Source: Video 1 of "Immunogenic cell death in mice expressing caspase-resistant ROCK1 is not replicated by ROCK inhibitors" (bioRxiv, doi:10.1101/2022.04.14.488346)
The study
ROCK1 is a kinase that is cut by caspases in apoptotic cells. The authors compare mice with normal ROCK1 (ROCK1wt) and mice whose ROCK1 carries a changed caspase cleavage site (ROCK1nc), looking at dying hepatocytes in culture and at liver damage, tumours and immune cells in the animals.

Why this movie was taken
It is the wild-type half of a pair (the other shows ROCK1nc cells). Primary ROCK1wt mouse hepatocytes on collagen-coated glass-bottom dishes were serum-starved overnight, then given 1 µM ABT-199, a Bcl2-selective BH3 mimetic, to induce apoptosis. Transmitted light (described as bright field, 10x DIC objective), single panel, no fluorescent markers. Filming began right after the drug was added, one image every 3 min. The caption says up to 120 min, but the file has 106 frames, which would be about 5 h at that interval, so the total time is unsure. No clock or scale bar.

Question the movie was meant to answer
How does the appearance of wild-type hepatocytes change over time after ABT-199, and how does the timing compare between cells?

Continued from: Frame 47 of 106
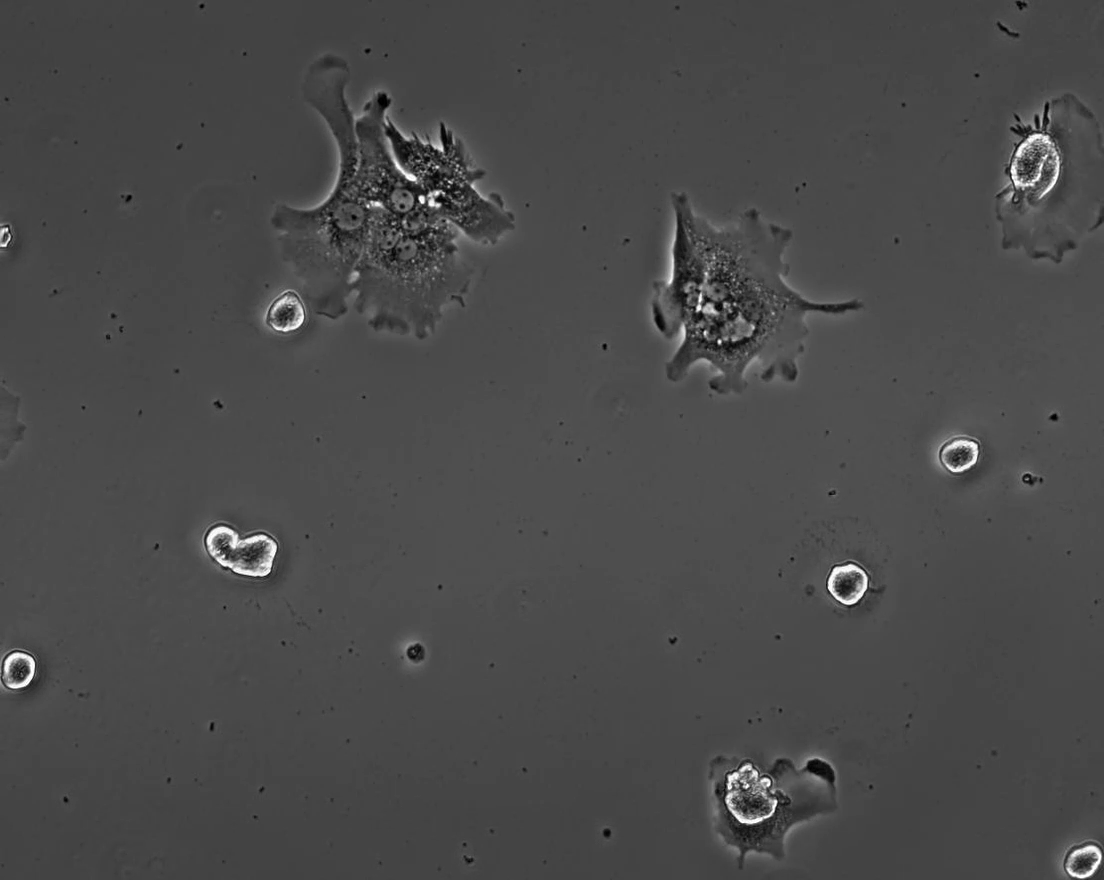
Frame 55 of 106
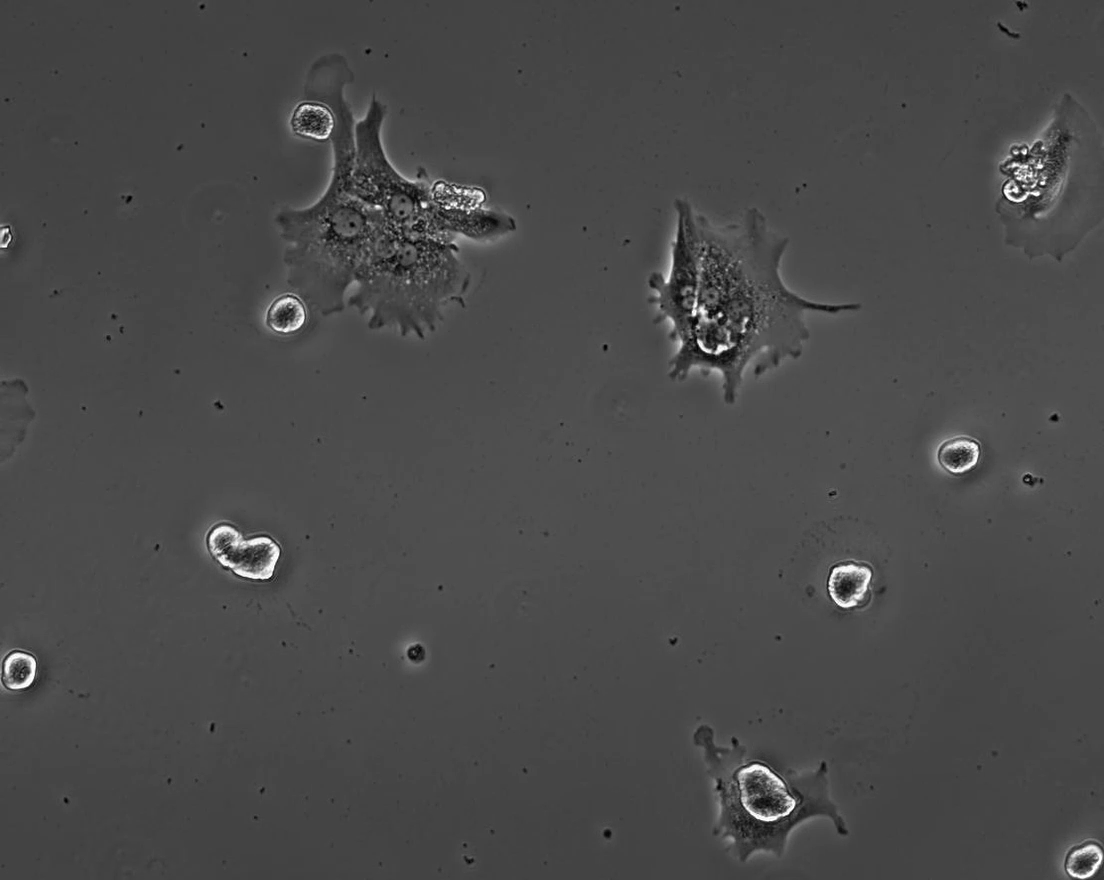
The upper island's granular upper-right cell now collapses, while the neighbours it touches keep clear nuclei and lamellae. Its spikes still hold at frame 48, it is contracted and starting to bleb at frame 49, and by frame 50 it is a strip of blebs pressed along the neighbour, with a lamella persisting beside it. Near-simultaneous release and blebbing fits a sudden rise in myosin force, probably through cut ROCK1, with cell-cell contact outlasting matrix adhesion. This cell waited a little over an hour, at the stated interval, between granulating and collapsing. The neighbour below it also carries granules by now and is still spread, so granulation again fails to fix the time of death.

The far-right pair's dying cell, smooth at frame 47, blebs from frame 48 and is still a cluster of large blebs at frame 55, so here blebbing followed rounding by about one interval. The lower island's corpse has instead become smooth by about frame 51, while its living neighbour's new lamella shrinks into thin arms and another arm grows out on the opposite side. A pale bulge starts on the lone hepatocyte's smooth corpse. The central island's left and lower margins also draw into short spikes, and its pale spaces narrow to a bright curved rim, so it may be nearing collapse.

The rounded body over the upper island's long arm drifted in from outside the field after frame 50, so it is a detached, probably dead cell and not a new death in the island.

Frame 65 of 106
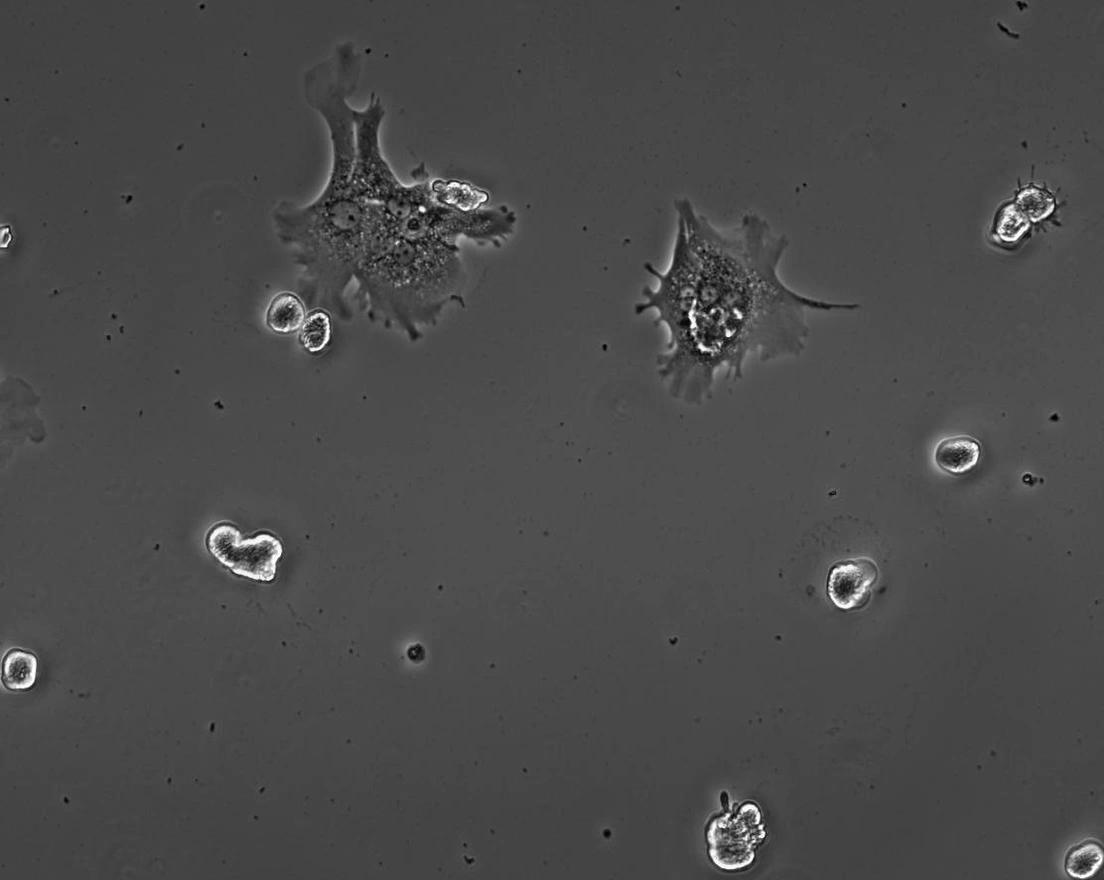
The surviving partners in both groups now die. In the lower island, the living neighbour draws its arms in through frame 58, has released the collagen by frame 59, and by frame 60 forms one clump with the older corpse; its part still blebs at frame 65. The right cell of the far-right pair narrows and darkens, keeps its thin lamella through frame 63, is contracted at frame 64, then by frame 65 is a rounded body ringed by radial retraction fibres. Both partners lagged the first death by roughly an hour at the stated interval, so contact with a dying cell does not reliably synchronise death, even though the lower island's two upper cells probably went together. Slow tensing followed by abrupt release again fits rising myosin force, probably through cut ROCK1.

The older far-right corpse lost its distinct blebs by about frame 62. The lone hepatocyte's corpse swells a larger pale, low-contrast bulge, perhaps early membrane failure.

The central island has not collapsed as I suggested: it keeps ruffling while its pale rim breaks into several vacuole-like spaces. The upper island's living cells stay spread with visible nuclei, though one gains a bright vacuole-like body.

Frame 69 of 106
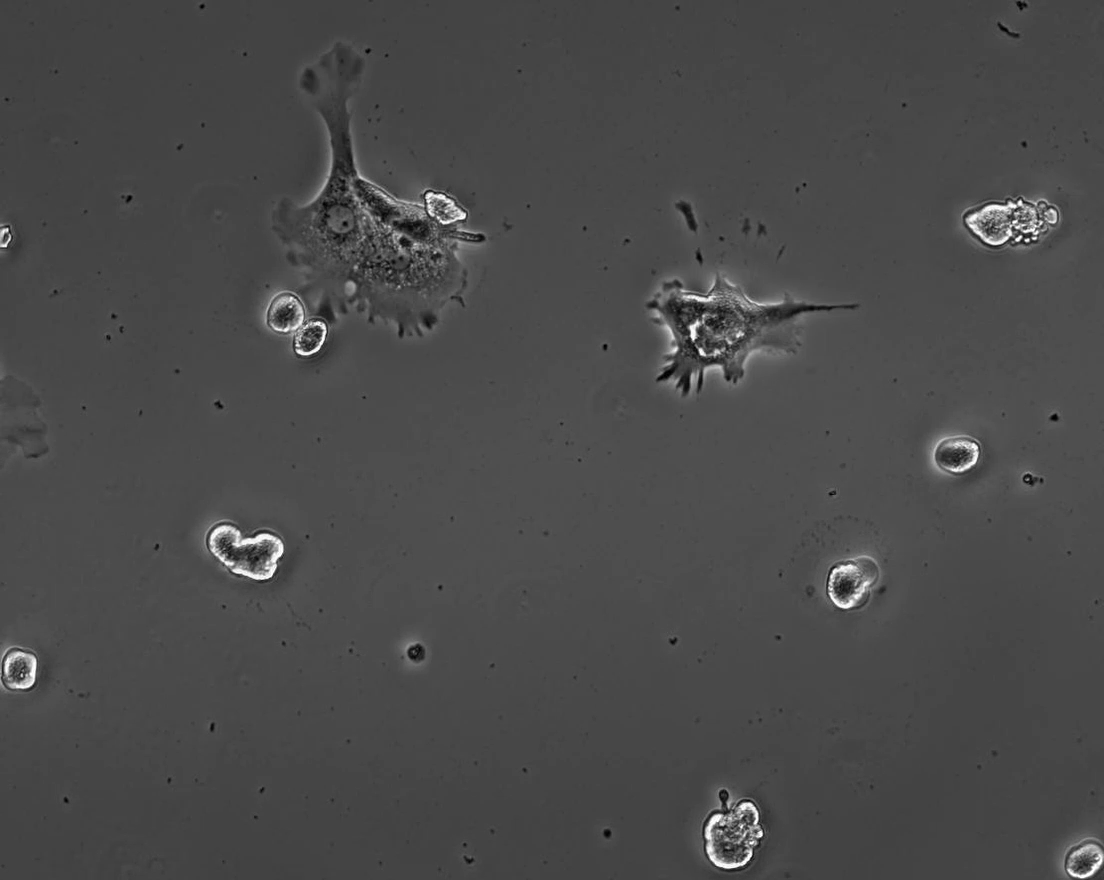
The two remaining islands now start to fail, both releasing their upper margins between frames 67 and 68. In the central island, the upper-right lamella draws into a thick, taut edge with trailing retraction fibres. By frame 69 the tall upper spike has also let go, leaving dark adhesive remnants on the collagen. The left and lower feet and the long right arm still hold, and no blebs show yet. Its nuclei stayed visible until just before the recoil, and the vacuole-like spaces then crowd together as the body shortens.

In the upper island, one cell loses its shorter arm by frame 68, then its right arm thins as it contracts into a dense band against neighbours that keep their lamellae and nuclei. Rising myosin force, probably from cut ROCK1, fits both. As the two islands do not touch, their near-simultaneous release may be chance.

The newer corpse of the far-right pair blebs from about frame 66, just after rounding, and is beaded by frame 69. The upper island's older corpse becomes compact and angular as its blebs subside.

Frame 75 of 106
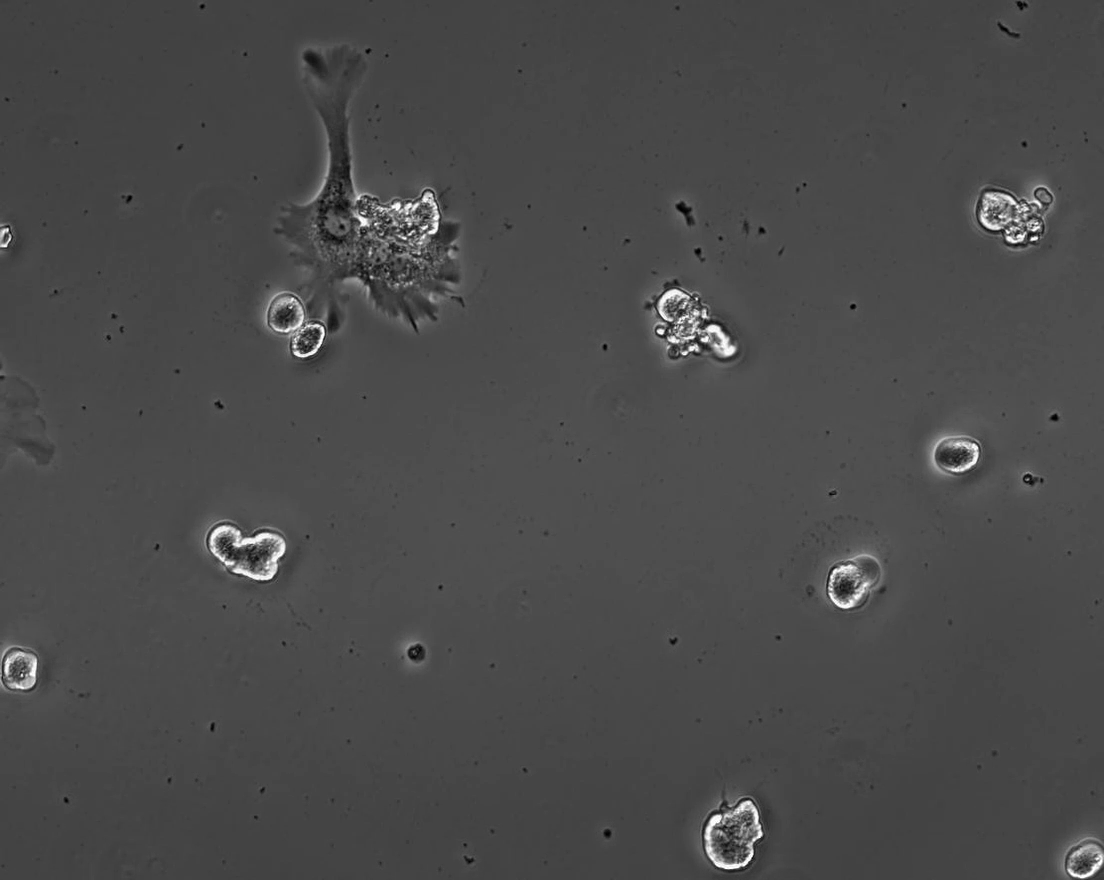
The central island and the contracting cell of the upper island complete their collapse one after the other, leaving the rest of the upper island as the main group of spread hepatocytes; a cell at the left edge also keeps its thin lamella. The central island shortens its feet through frame 70, then by frame 71 has lost its long arm and most anchors, with a lower foot holding until about frame 72. Two parts recoil together but behave differently. One blebs and pushes out a large bulge by frame 75. The other is a smooth, refractile lobe that never blebs and keeps small feet on the collagen at its upper-left side, so it may be a second cell drawn in by its neighbour and not yet dying.

In the upper island, the dense cell blebs at frame 72 while its right arm still grips, releasing it by frame 73. Blebbing can thus precede full detachment, suggesting that cortical tension, probably from cut ROCK1, rises before the last adhesions fail. Its surviving neighbours now draw their lower margins into spikes, although a nucleus and the long arm persist.

The newer far-right corpse's fine blebs give way to fewer, larger ones, and the lower island's corpse smooths.

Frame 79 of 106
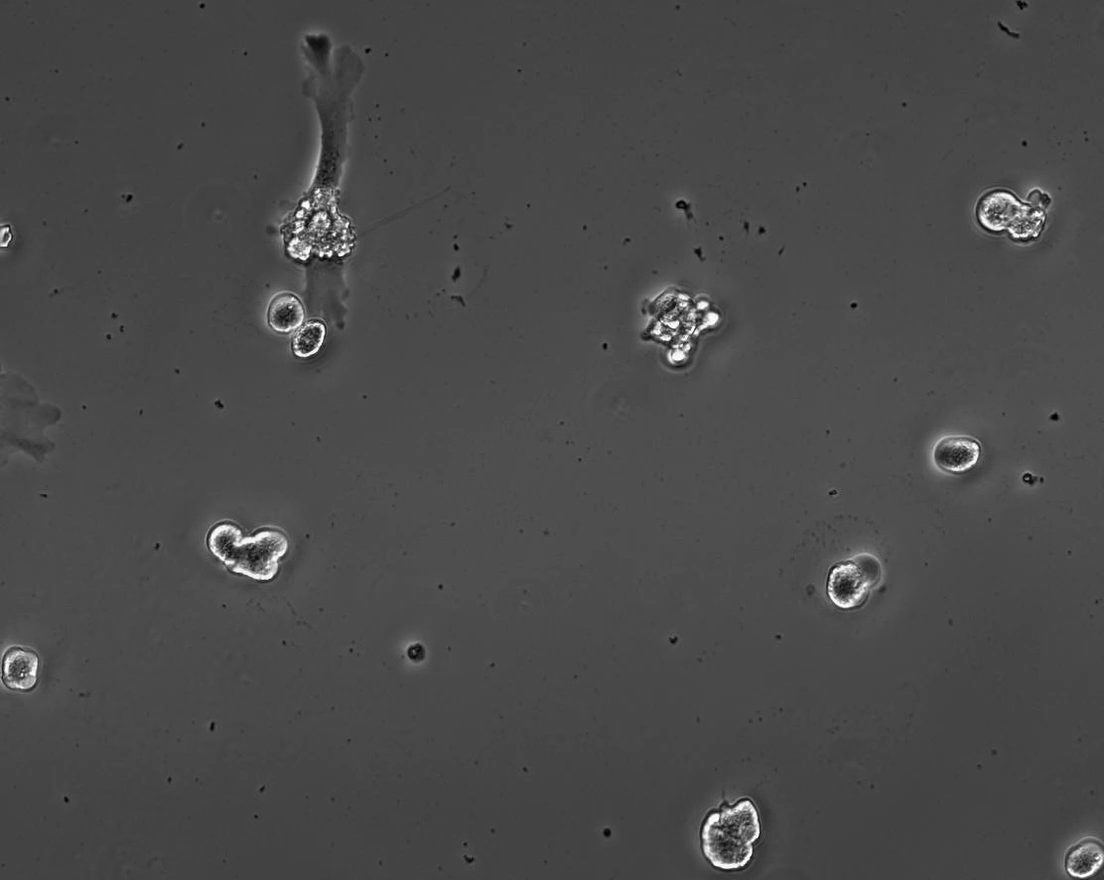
The granular, spiky part of the upper island gives way between frames 75 and 76, within one interval, as its lower and right lamellae vanish and leave dark remnants, a dotted arc and a fine thread on the collagen. The blebbing mass recoils toward the long-armed neighbour and covers the nucleus that was visible at frame 75. This fits high myosin force, probably from cut ROCK1, pulling the dying cells in while the cell-cell contacts hold.

The neighbour's long arm and lower foot stay attached through frame 79, but both thin and the arm's tip splits. That cell is probably under rising tension too, though its hidden body makes its state uncertain.

The central island's bulge rounds up on a stalk at frame 76, then draws back as other blebs grow, so its cortex still remodels actively and probably still has ATP. Beside it the smooth lobe, still footed on the collagen, loses its bright rim and flattens through frames 77 to 79 without blebbing, unlike the shrinking of a corpse. The newer far-right corpse merges its blebs into smoother lobes. The left-edge cell's thin lamella is still changing shape.

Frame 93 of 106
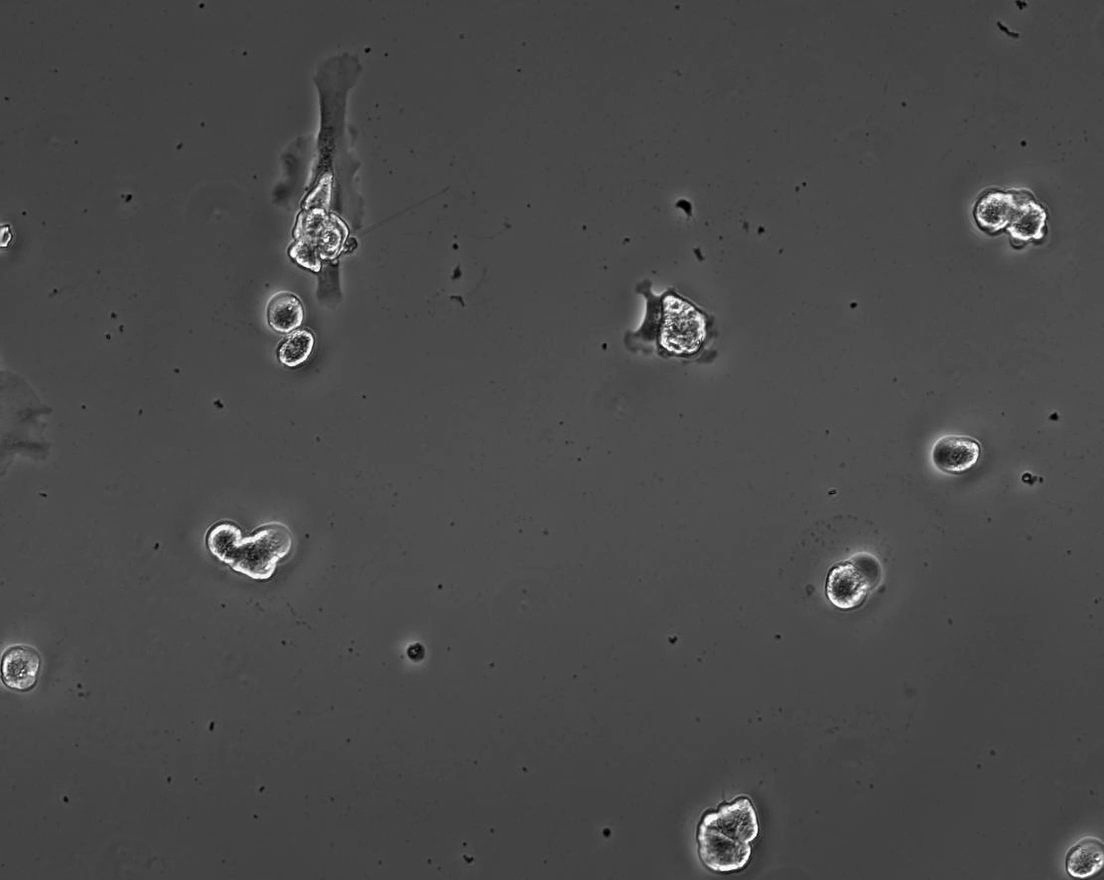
The central island still holds at least one living cell. From about frame 80 a dark, thin lamella spreads from the place where the smooth, unblebbed lobe had kept its feet, and it becomes a concave sheet on several feet by frame 93. Such regrowth needs actin assembly, ATP and new matrix adhesions. The simplest reading is that the smooth lobe was a living neighbour, pulled round when the dying cell recoiled and now spreading again; another cell hidden beneath the corpse is less likely but possible. The corpse's blebs meanwhile subside into an angular body.

The upper island's long-armed cell also stays alive: it pulls in its arm tip and lower foot but extends new lamellae on both sides of the arm from about frame 87. The corpse on it loses its fine blebs and is drawn into pointed lobes, probably by persisting cell-cell contacts.

The antler-shaped cell's clump develops a paler lobe, perhaps from membrane failure. The newer far-right corpse is smooth by frame 84, but from about frame 90 pale, low-contrast bulges lift off this pair of corpses. They enlarge without drawing back, so they look more like early membrane failure than renewed contractile blebbing. The left-edge cell remains spread.

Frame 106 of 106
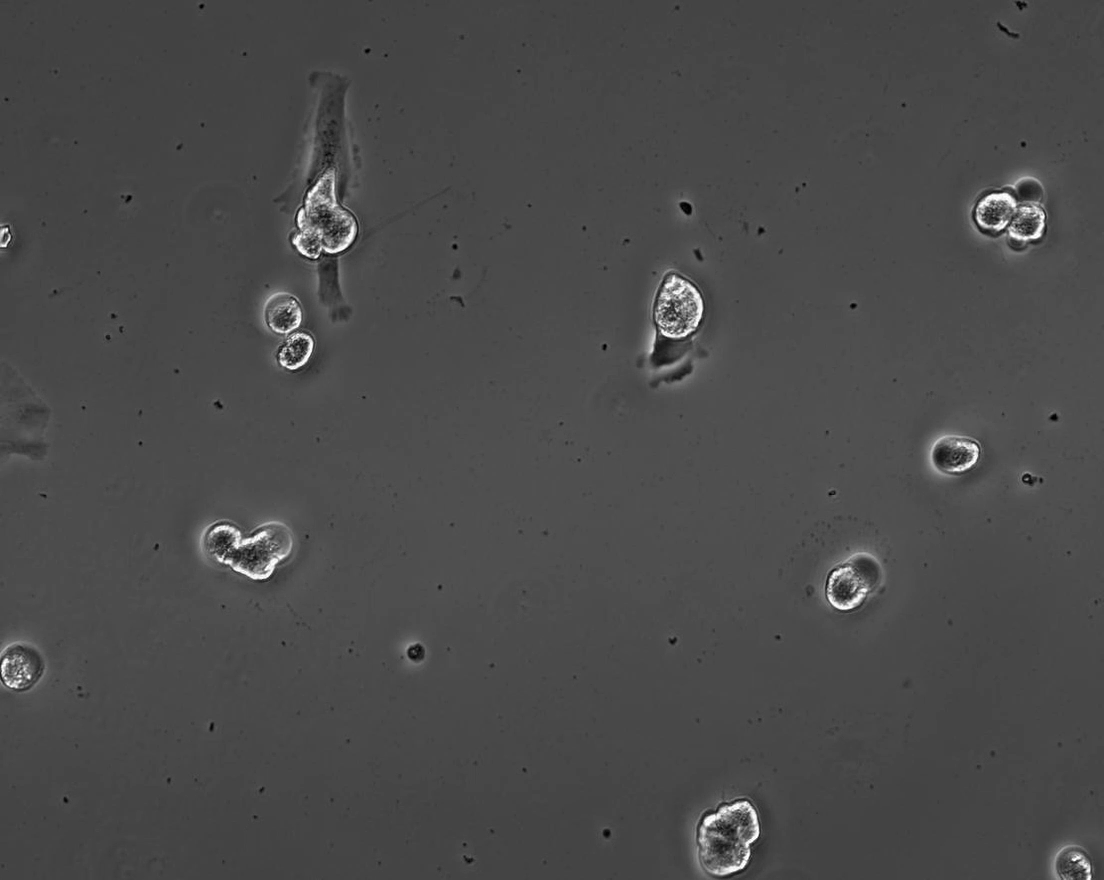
The two surviving cells attached to corpses keep reorganising their adhesions, and no further hepatocyte collapses. In the central island, the living cell gives up its upper-left foot by frame 97, then builds a ruffled lamella along its lower side by frame 102. The corpse is carried along and reshaped into a teardrop. This switch in leading edge needs actin assembly and controlled contractility, so it supports a living neighbour. The upper island's long-armed cell enlarges its left lamella until about frame 97 and then withdraws it to thin fibres, while its lower foot extends and ruffles.

The corpses move into a later phase. The upper island's lobes merge into fewer, smoother ones, and the far-right pair's pale, low-contrast blisters keep swelling, one becoming a large dark-centred sphere by frame 104, probably secondary membrane failure.

Collapses ran from about frame 4 to frame 76, each usually taking minutes after very different waits. Cell-specific Bcl-2 dependence could set the wait, and cleaved ROCK1 may power the contraction, but neither is measured, and the second needs comparison with ROCK1nc cells.

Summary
Spread hepatocytes balance actomyosin tension against adhesion to collagen. ABT-199 blocks Bcl-2, which can let Bax and Bak release cytochrome c and activate caspases; hepatocyte survival is known to rest mainly on Bcl-xL and Mcl-1 (PMC12162870). In other cells, caspases then cut ROCK1, and the active fragment drives contraction and blebbing (PMC11139034). Neither step is measured here.

In this movie the already granular cells collapsed first, from frame 4 (about 9 min at the stated interval). Initially smooth cells filled with perinuclear granules, waited, then lost their anchors, recoiled and blebbed. The lone hepatocyte went at frame 24 (about 70 min), the antler-shaped cell by frame 28, probably two lower-island cells at frame 37 and the third by frame 59, and the far-right pair by frames 47 and 65. The upper island lost cells between frames 49 and 76 (about 145–225 min), and the central island contracted by frame 71. Blebs usually subsided into smooth bodies, some of which later grew pale bulges, probably leaking membrane. At frame 106 (about 315 min), a left-edge cell and probably one cell attached to each of two corpse clusters remained spread.

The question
Wild-type hepatocytes change from spread to granular, then retract, round and bleb, and finally smooth. The cell footprint fell in one to three intervals in 11 of 12 measured retractions (five in the stepwise one), whereas onset varies from frame 4 to 76, even between touching cells. Blebbing came with retraction (frames 23–24), after rounding (47–48) or before the last anchor released (72–73).

The movie answers the descriptive question clearly for this one field: compare frames 1, 26, 47, 75 and 106. Exact timing is only partly answered, because the caption's 120 min conflicts with about 315 min for 106 frames, and overlapping cells hide some deaths. Without a vehicle control it cannot assign death to ABT-199. In the paired ROCK1nc field, cells also turn granular, retract and in several cases bleb, so these steps do not strictly need ROCK1 cleavage. One ROCK1nc cell rounded without obvious blebs among dark adhesive knobs, and several islands there took longer to retract, which fits weaker force, but single fields with overlapping cells cannot establish it.

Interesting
1. Granules obscure nuclei long before many collapses, with variable waits (lone cell, frames 7–24; upper-right cell of the upper island, about 27–49; left far-right cell, about 10–45). The long-armed cell gained some granules by about frame 70 yet was still spread at the end, so they do not guarantee collapse within the movie. They could be swollen mitochondria, lipid or vesicles. I am fairly sure of the sequence but not of their identity. Mitochondrial, lipid and lysosomal dyes with a caspase-3 reporter, plus a starved vehicle control, would test this.

2. Dying cells release collagen but stay attached to neighbours, and lamellae grow out beside corpses (frames 41 and 80–106). In the central island a smooth lobe that kept its feet and never blebbed flattened and spread again, so a neighbour pulled round by a dying cell can probably recover. Cadherin contacts may outlast matrix adhesions. I am moderately sure, since the cells overlap. Mosaic membrane labels, E-cadherin imaging and a caspase reporter would separate these.

3. Smoothed corpses change again: pale bulges that swell without drawing back appear from about frame 53 on the lone cell's corpse and from about frame 90 on the far-right pair. This looks like secondary necrosis more than renewed contractile blebbing. My confidence is moderate; propidium iodide, an ATP sensor and late ROCK inhibition would test it.

